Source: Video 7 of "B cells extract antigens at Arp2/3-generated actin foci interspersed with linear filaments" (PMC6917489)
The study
The authors image F-actin in B cells that contact antigen-bearing plasma membrane sheets (PMSs, made from HEK293T cells on glass), and test how two classes of actin-polymerising machinery, the Arp2/3 complex and formins, relate to actin organisation and antigen uptake.

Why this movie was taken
It follows one formin, DIAPH1, together with F-actin in the living synapse; a companion movie does the same for the Arp2/3 subunit ARPC2. A Ramos cell (human B cell lymphoma line) co-expresses DIAPH1-mRuby and Lifeact-GFP (F-actin reporter) and is spread on a PMS loaded with anti-IgM F(ab')2, a surrogate antigen that binds the B cell receptor. No inhibitor is mentioned. TIRF microscopy shows only the zone close to the contact surface. Panels: DIAPH1 (left, grey), Lifeact (middle, grey), overlay (right; DIAPH1 magenta, Lifeact green). The printed clock is in seconds, 0.0 to 314.3, over 450 frames (about 0.7 s per frame on average). No scale bar is visible in the frames supplied.

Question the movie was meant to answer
Where is DIAPH1 in the synapse over time, and how do its position and changes relate, if at all, to those of F-actin?

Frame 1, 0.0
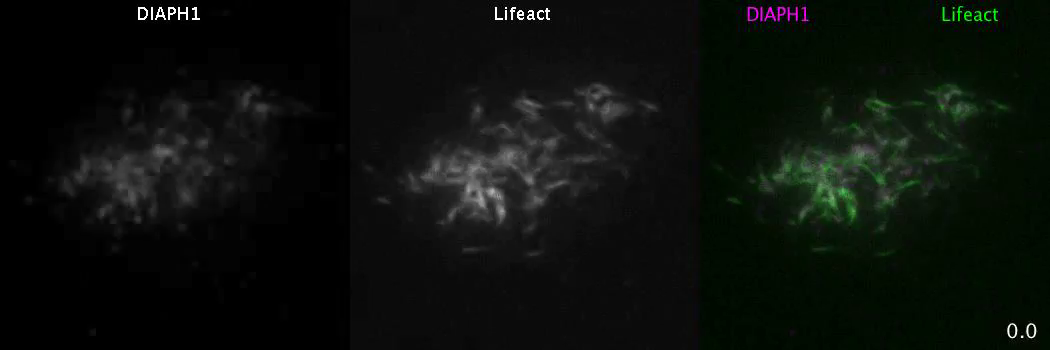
The contact face of a Ramos B cell is already engaged with antigen, and its actin is organised as a loose mesh of short, curved fibres and bundles rather than one continuous peripheral ring. When B cell receptors bind anti-IgM on the membrane sheet, their signalling is known to activate Rho-family GTPases, which direct actin assembly. Arp2/3 nucleates branched networks; DIAPH1, once released from autoinhibition by RhoA, nucleates unbranched filaments and rides their growing barbed ends. Actin forces help the cell gather antigen and pull it from the sheet for uptake. The experiment asks whether DIAPH1 tracks particular actin structures as they form and disappear.

Lifeact is densest in a cluster of thick bundles toward one side of the synapse, while a looped structure with a short outward process and isolated thin fibres lie nearer the margins. DIAPH1 occupies the same territory as a mottled haze that is only partly patterned like the fibres: it is somewhat brighter on them than between them, and it faintly traces the loop and its process, but with much less contrast than Lifeact, and its brightest patch is not at the thickest bundles. Several outlying fibres carry little detectable DIAPH1. Shared territory alone is weak evidence of association: closer membrane contact would brighten both reporters in TIRF, and some of the haze is probably cytosolic, inactive formin. Their changes over time will be more telling.

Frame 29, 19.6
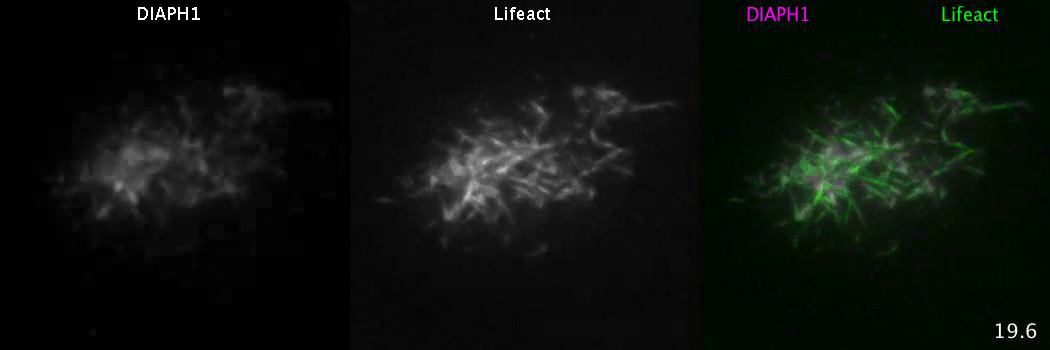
The synaptic actin remodels within seconds: thick, arched bundles give way to a denser mesh of longer, straighter fibres fanning out from the cluster across the middle of the contact. The arch shrinks gradually from about 10 s as the central fibres brighten and those beyond lengthen and interlace. This probably combines disassembly, new polymerisation and sliding or merging of existing fibres, perhaps with myosin pulling; Lifeact cannot separate these. At the far margin, the loop opens and its thin, straight actin process reaches farther outward.

DIAPH1 becomes more concentrated over the dense cluster, rising by about 30% in step with Lifeact there rather than after it. Its broad patch copies the fibre pattern only in part, and the new interlacing mesh stands out far less in DIAPH1 than in Lifeact. DIAPH1 keeps faintly tracing the marginal process as it lengthens, so it is not separate from fibres. RhoA-driven recruitment could explain the patch, but because both reporters climb together, closer membrane contact remains possible.

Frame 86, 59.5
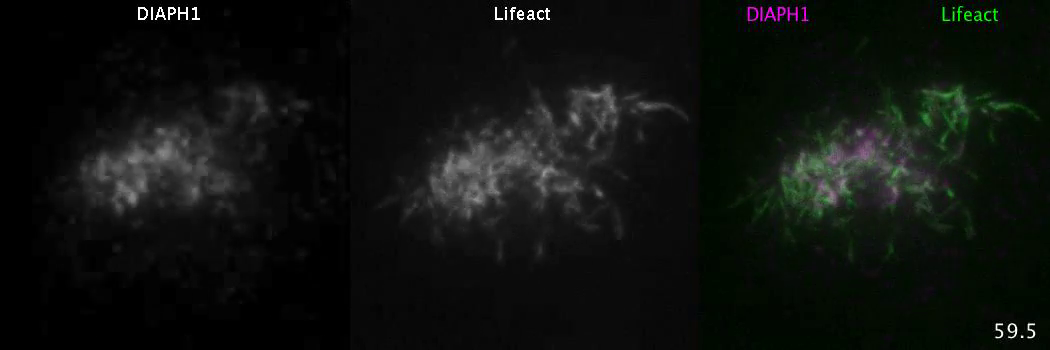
The synapse's central actin breaks down from long, crossing fibres into a finer mesh of short fibres and small foci, while thin actin fibres still reach outward around it. The long central fibres are mostly gone by about 39 s, and the mesh becomes more granular by 59.5 s. Severing and renewed short-filament assembly, perhaps by Arp2/3, could produce this, as could fibres tilting out of the TIRF zone. The outlying actin cluster persists but keeps rearranging, so turnover is not confined to the centre.

DIAPH1's earlier patch loosens by about 27 s. DIAPH1 then occupies a mottled central band, and from about 33 s part of it is relatively enriched where Lifeact is weaker. The outlying cluster and radiating fibres show the reverse: strong Lifeact, faint DIAPH1. Meanwhile the contact zone's total DIAPH1 signal rises by about a third while Lifeact holds steady. The regional mismatch makes closer membrane contact alone a weaker explanation. DIAPH1 could be accumulating at the membrane or sit at filament ends too fine to resolve, but cytosolic formin or an imaging change remains possible; enrichment does not show that it is nucleating actin there.

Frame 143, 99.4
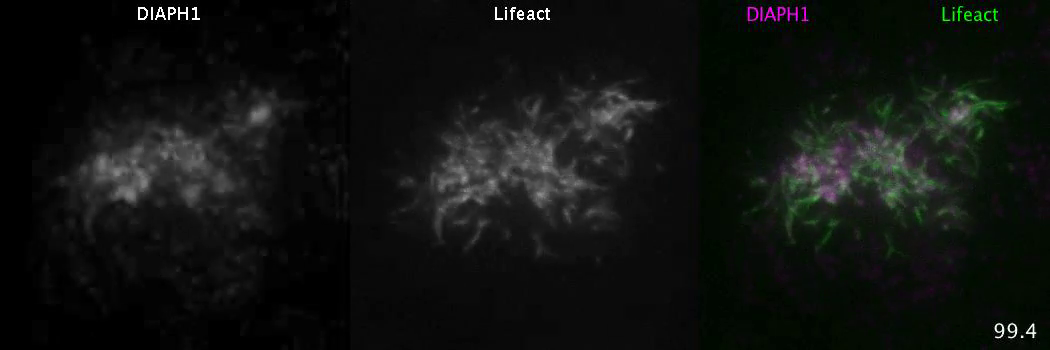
The synapse moves its densest actin from one flank of the main mesh toward the middle, where a compact hub with radiating short fibres forms by 92-99 s; from about 85 s its densest point is a focus at the hub's inner edge. The mesh first coarsens into discrete, crossing fibres (about 73-86 s), so filaments are probably disassembling on the flank while assembling or gathering centrally. The outlying cluster loosens into separate fibres, then compacts again as its long outward process shortens, perhaps by myosin pulling or depolymerisation.

DIAPH1 does not follow this shift but runs against it: its brightest zone moves from the central band to the flank by about 78 s. Its relative enrichment there from about 86 s combines a small DIAPH1 rise with a larger fall in Lifeact. That argues against DIAPH1 level simply setting local F-actin density, and against membrane contact driving both signals together. In the outlying cluster, by contrast, a DIAPH1 spot brightens within the compacting actin by 99.4 s, so its earlier DIAPH1-poor state was not fixed. DIAPH1 also faintly traces a curved marginal fibre. Recruitment to selected structures is possible, but at the cluster closer contact could contribute.

A faint, nearly motionless DIAPH1-channel mottle also emerges beyond the actin mesh. It could be formin at the cell's underside, or background revealed by an imaging change.

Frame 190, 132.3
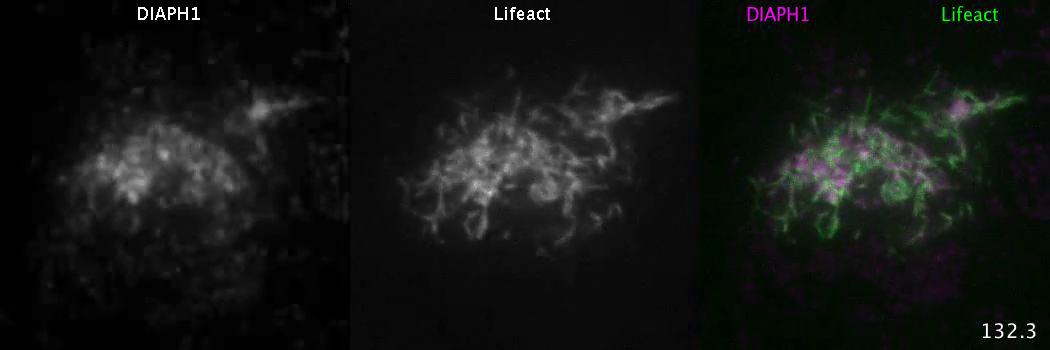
The synapse disperses its compact central hub and rebuilds the actin as an arched mesh of curved fibres with rounded structures along its inner edge. The dense actin focus at the hub's margin lasts until about 113 s, then broadens into a rounded patch that looks ring-like by 132 s; a second loop closes at the outer edge of the DIAPH1-rich flank from about 121 s. Branched, Arp2/3-driven assembly around a membrane patch could produce such foci and rings, but so could bending bundles. Without an antigen signal, uptake there is only a guess.

DIAPH1 is clearly sparse at the flank loop, with little more than half the mesh's usual DIAPH1 for its Lifeact, but only slightly so at the ring-like patch. It stays strongest on the flank, while by 127-132 s its band also follows the mesh's broad arch more clearly than its individual fibres. The outlying cluster keeps its DIAPH1 spot and narrows into a lengthening process, which DIAPH1 now clearly follows. That fits formin-supported elongation, and suggests DIAPH1 associates with selected structures, but cytosol filling a closely apposed protrusion could look similar.

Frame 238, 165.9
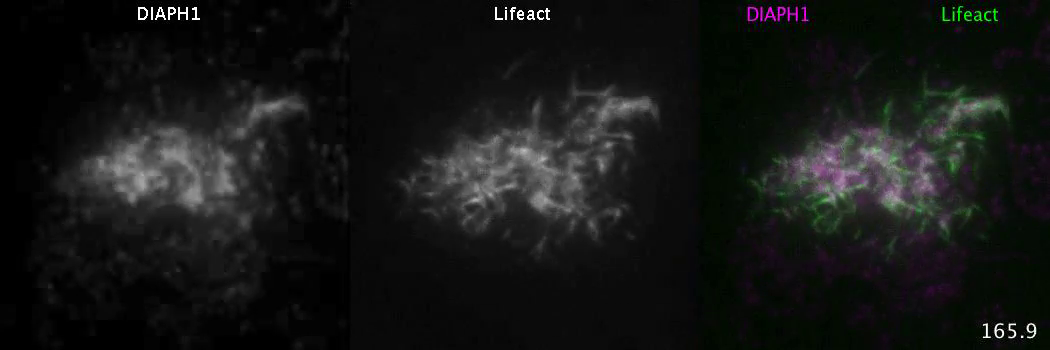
The synapse dismantles its rounded actin structures and fills the gap beneath the arch with a mesh of short, crossing fibres. The ring-like patch loses its outline by condensing into a dense focus at about 144-150 s, which fades by 154 s and brightens again at the same place from about 160 s. The flank loop breaks up by about 149 s, so neither ring nor loop was a stable compartment, but the inner-edge site is one where actin repeatedly condenses. Local bursts of branched assembly could explain this; gathering of existing fibres could too.

DIAPH1 spreads into the formerly sparse gap by about 143 s, and rises only modestly at the first dense focus. By 160-166 s it sharpens into a curved band ending in a bright focus, which coincides with the returning Lifeact focus. This is the clearest match yet inside the main mesh, although DIAPH1 still covers the flank broadly and most peripheral fibres carry little.

The outlying process loses its thin tip by about 149 s and becomes a short, blunt bundle, while DIAPH1 changes from a spot to a streak along it. DIAPH1 therefore stays with this actin after lengthening stops, so its presence alone does not signify elongation; bundle-associated formin or cytosol in a closely apposed protrusion could explain it.

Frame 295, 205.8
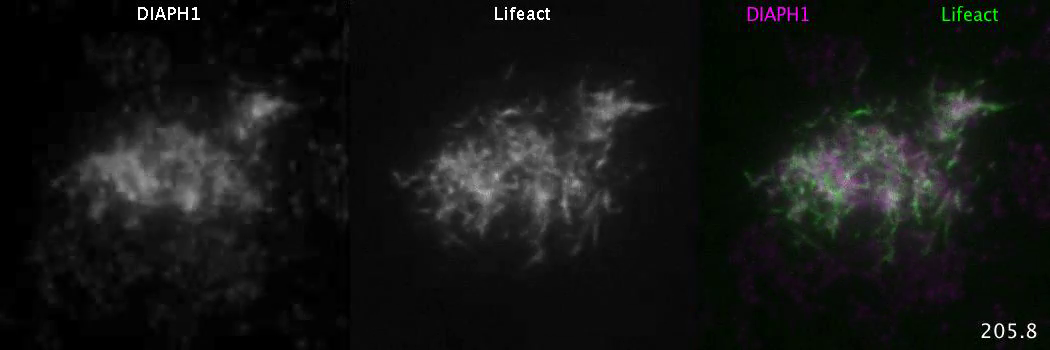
The synapse turns its coarse crossing mesh into a finer one fringed by short fibres, and from about 189 s begins shifting some actin back toward the DIAPH1-rich flank. The dense inner-edge focus stays strong from about 168 to 179 s, as a compact, elongated patch, then partly merges into a more even mesh by 186 s. Fibres reach out from the margin around 186-192 s and keep changing, which probably reflects rapid turnover of many short filaments rather than growth of one stable network.

DIAPH1 loses its curved band by about 172 s but accumulates at the actin focus, rising with Lifeact to more than twice its average for the mesh. It keeps that level until about 193 s, after the actin has declined, and a bright DIAPH1 spot is still there at 205.8 s. DIAPH1 therefore joins this site with its actin and outlasts the actin peak, which fits retention on a membrane patch or on remaining filaments. The flank is relatively DIAPH1-rich through much of the interval; by the end Lifeact has risen there too, so the mismatch narrows. Local assembly promoted by DIAPH1 could explain this, but so could closer contact.

The outlying bundle splays, then compacts around a thin, pointed process. DIAPH1 gathers at its base and is only faint along the process, so the close pairing seen at 132 s is not a fixed feature of protruding actin.

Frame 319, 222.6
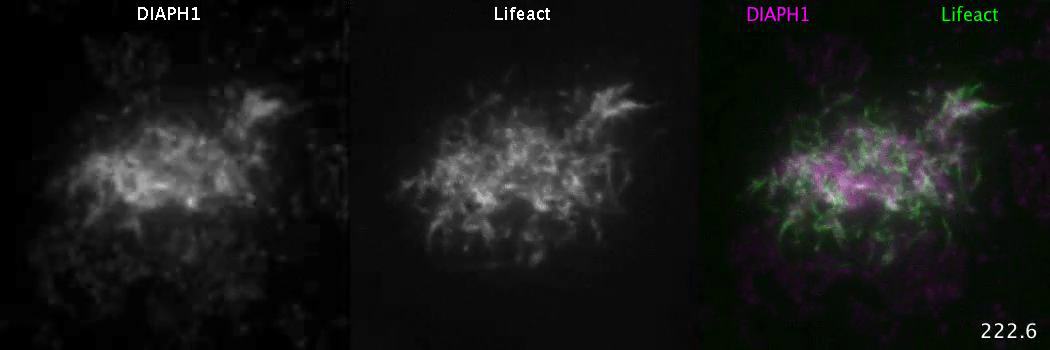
The synapse keeps the modest shift of actin toward its flank until about 217 s, then evens out slightly as the mesh coarsens into curved, interlacing fibres with gaps between them. Turnover and bundling could both contribute.

DIAPH1 sharpens in place rather than moving: at the inner part of the flank, where it was already strongest, it condenses into a compact patch, brightest around 217-222 s, while Lifeact there stays comparatively weak and flat. A rise in one reporter without the other is hard to explain by closer membrane contact alone, so local DIAPH1 recruitment is more likely, perhaps through RhoA. By 220-223 s the patch extends a short streak, and a small DIAPH1 spot re-sharpens at the site of the earlier inner-edge focus; both overlap Lifeact. Actin assembled by DIAPH1, or DIAPH1 binding existing bundles, could give this overlap, and the sequence alone does not show which.

The outlying process splays into a fork, and DIAPH1 again forms a streak along its shaft. Most marginal fibres remain DIAPH1-poor, although a few near the flank now carry a faint signal.

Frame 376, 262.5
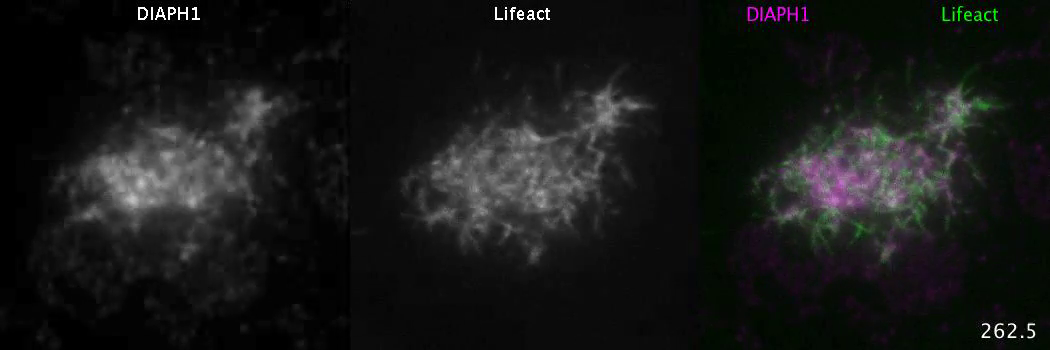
The synapse converts its coarse, gapped mesh into a finer, more even network by about 249-262 s, while short fibres at its margin keep changing. Many short filaments turning over could sustain this network without a lasting architecture.

DIAPH1's streak fades by about 230 s, but its brightest zone on the inner flank never disperses, and from about 242 s it enlarges toward the synapse edge. Lifeact falls over the newly covered part as DIAPH1 rises, which again favours local retention or recruitment over closer contact alone. The steady position suggests a persistent membrane or signalling zone, perhaps RhoA-rich, but does not show that DIAPH1 builds the mesh.

The outlying fork becomes a star: processes radiate by 242 s, its core opens into a loop near 249 s, then compacts, and by about 259-262 s a curved actin bundle links it to the main mesh. DIAPH1 stays mainly in the core, with little in the arms. A small detached marginal spot, already present at 222.6 s, lengthens into a bundle by about 242 s and carries both reporters, so DIAPH1 association at the periphery remains selective.

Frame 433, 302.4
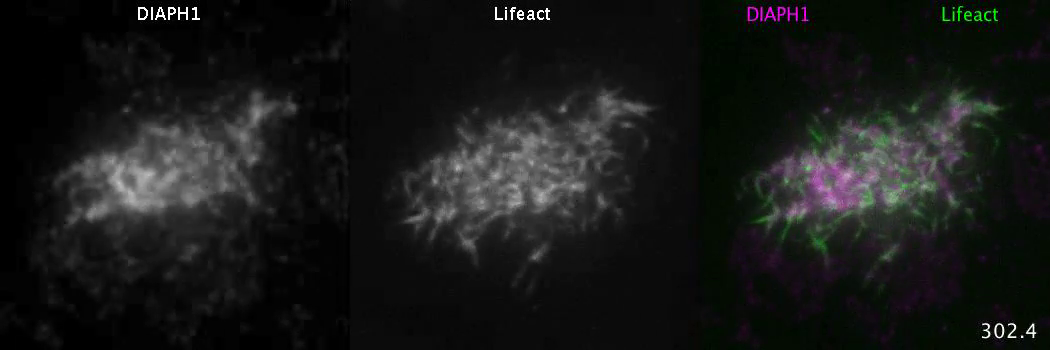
The synapse keeps renewing its fine actin network and merges the outlying cluster more fully with the main mesh. The cluster's star draws out and splays, and from about 283 s short fibres fill the gap beside it, leaving a tapered extension by 302.4 s. New assembly and splaying of existing bundles could both contribute. Within the mesh, a dense actin focus flares at about 294-302 s, brightest near 298 s, at the same inner-edge site that condensed earlier, next to a small, short-lived ring. Recurrence at one place suggests a local trigger, possibly an antigen-rich patch driving Arp2/3, which this movie cannot show. Marginal fibres form longer spikes near the flank, and the small separate bundle gains a second streak farther out.

DIAPH1 barely changes at this focus, although it joined strongly at about 168 s, so formin accumulation is not needed for actin to condense there. Its flank patch persists for the whole interval, while Lifeact there shows only changing fibres and no matching patch. This strengthens the case for a lasting membrane or signalling zone that retains the formin. In the cluster, DIAPH1 holds a core spot until about 283 s, dims as the actin splays, then spreads along the extension and its bridge to the mesh. Most marginal spikes remain DIAPH1-poor, but one bundle at the flank's edge brightens in DIAPH1 from about 283 s.

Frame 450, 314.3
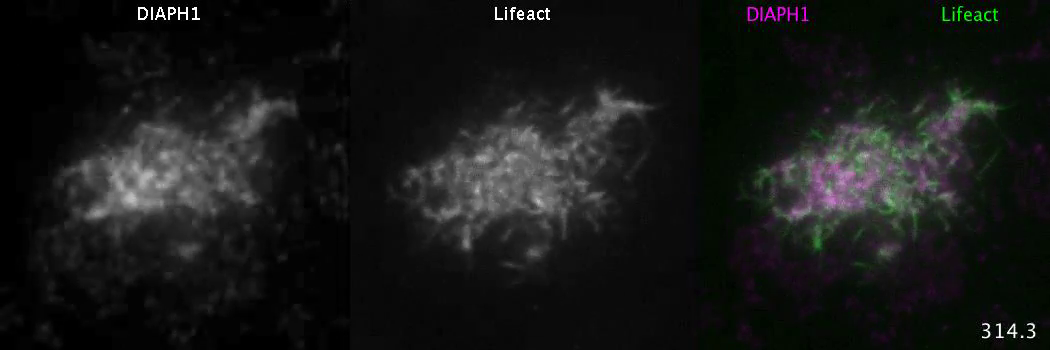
The synapse gathers its actin into a denser, rounded central mesh while its edges thin. Flank spikes shorten and a sparse pocket opens inside the flank margin from about 308 s, leaving a rim of curved fibres. Diffuse Lifeact rises centrally as individual fibres become harder to resolve, so finer filaments, inward gathering or closer contact could all contribute.

DIAPH1's patch stays in place to the last frame and keeps its brightness relative to the mesh, although it looks more mottled at the end. The lasting zone proposed earlier therefore far outlives individual fibres. DIAPH1 also follows the tapered extension's shaft, the curved rim around the pocket and the bundle at the flank's edge, while a long, thin fibre beside the extension and most marginal spikes carry little. The separate bundle shortens to a small spot retaining both reporters.

Over the whole movie, the DIAPH1 signal in the field rises about threefold while Lifeact rises less than twofold. DIAPH1 is persistently somewhat brighter on fibres than between them, yet much of it is a broad haze, and its level adds almost nothing to predicting where fibres will be seconds later. Testing whether it drives assembly would require perturbing it.

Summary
B cell receptors that bind antigen are known to activate GTPases that direct actin assembly: Arp2/3 builds branched networks, and formins such as DIAPH1 extend unbranched filaments. In this Ramos synapse, the actin-rich territory keeps roughly the same place throughout while its fibres are rebuilt within seconds to tens of seconds. Thick arched bundles (0 s) become long, crossing fibres (about 20 s), then a finer mesh (60 s). A central hub forms (92-99 s) and gives way to an arched mesh with rounded structures (132 s), which are lost by about 150 s. Later the network alternates between coarse and fine, and by 314 s it is a denser, rounded mesh that has joined the outlying cluster. One inner-edge site repeatedly condenses actin into a dense focus. The DIAPH1 signal in the field rises about threefold, mostly by about 175-225 s, against less than twofold for Lifeact. Its brightest zone moves from a central band to the flank by about 78 s and stays mainly there. A faint static mottle outside the mesh brightens too, so focus or illumination may add to the rise. Turnover, sliding, myosin pulling and changing membrane contact could all contribute to the remodelling. The movie does not show receptor signalling, antigen uptake or which nucleator made any filament.

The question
The movie answers partly. DIAPH1 shares the actin territory as a broad haze with a partial fibre pattern: in the centre it is about 1.4 times brighter on fibres than in the gaps, against about 1.9 times for Lifeact. Many marginal fibres carry less. The fibre-scale match is best at zero delay, with only a slight tilt toward DIAPH1 trailing by several seconds; the companion ARPC2 movie tilts slightly the other way. On the flank, DIAPH1 is enriched beyond Lifeact for long periods, and actin there remodels without matching changes. Overlap is clearer on an outlying process (132.3 s), a curved band and focus (165.9 s), a streak (222.6 s) and the tapered extension (314.3 s). DIAPH1 therefore associates with F-actin, but in changing proportion, and its level hardly predicts later fibres. This is one cell without perturbation; some GFP signal leaking into the DIAPH1 channel cannot be excluded, though the changing proportions argue against it as the whole explanation. Cause is untested.

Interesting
1. From about 160 s to the end, the brightest DIAPH1 stays within one small zone of the inner flank, while the brightest actin moves between sites. This could mark a RhoA-rich or membrane-retention zone. I am fairly sure of the persistence, but not of its cause. A RhoA activity sensor, a membrane marker and a GTPase-binding mutant of DIAPH1 would test it.

2. Actin condenses repeatedly at one inner-edge site (about 85-113, 144-150, 164-180 and 294-302 s), once via a ring-like patch. DIAPH1 accumulates strongly in the third episode, lingering after the actin peak, but barely changes in the last. These could be Arp2/3-built sites at an antigen patch, with the formin optional, or simply gathered bundles. I am fairly sure of the recurrence, but unsure of its function. Imaging labelled antigen with ARPC2 and DIAPH1, with and without Arp2/3 inhibition, would help.

3. In the outlying cluster, DIAPH1 lies along the process (132, 166 s), at its base (206 s), or mainly in the core of the star with little in its arms (242-262 s). Formin could be exchanging between membrane and bundles, or cytosol could be filling thicker regions. I am moderately sure of the redistribution. A cytosolic volume marker and single-molecule DIAPH1 tracking could separate these.

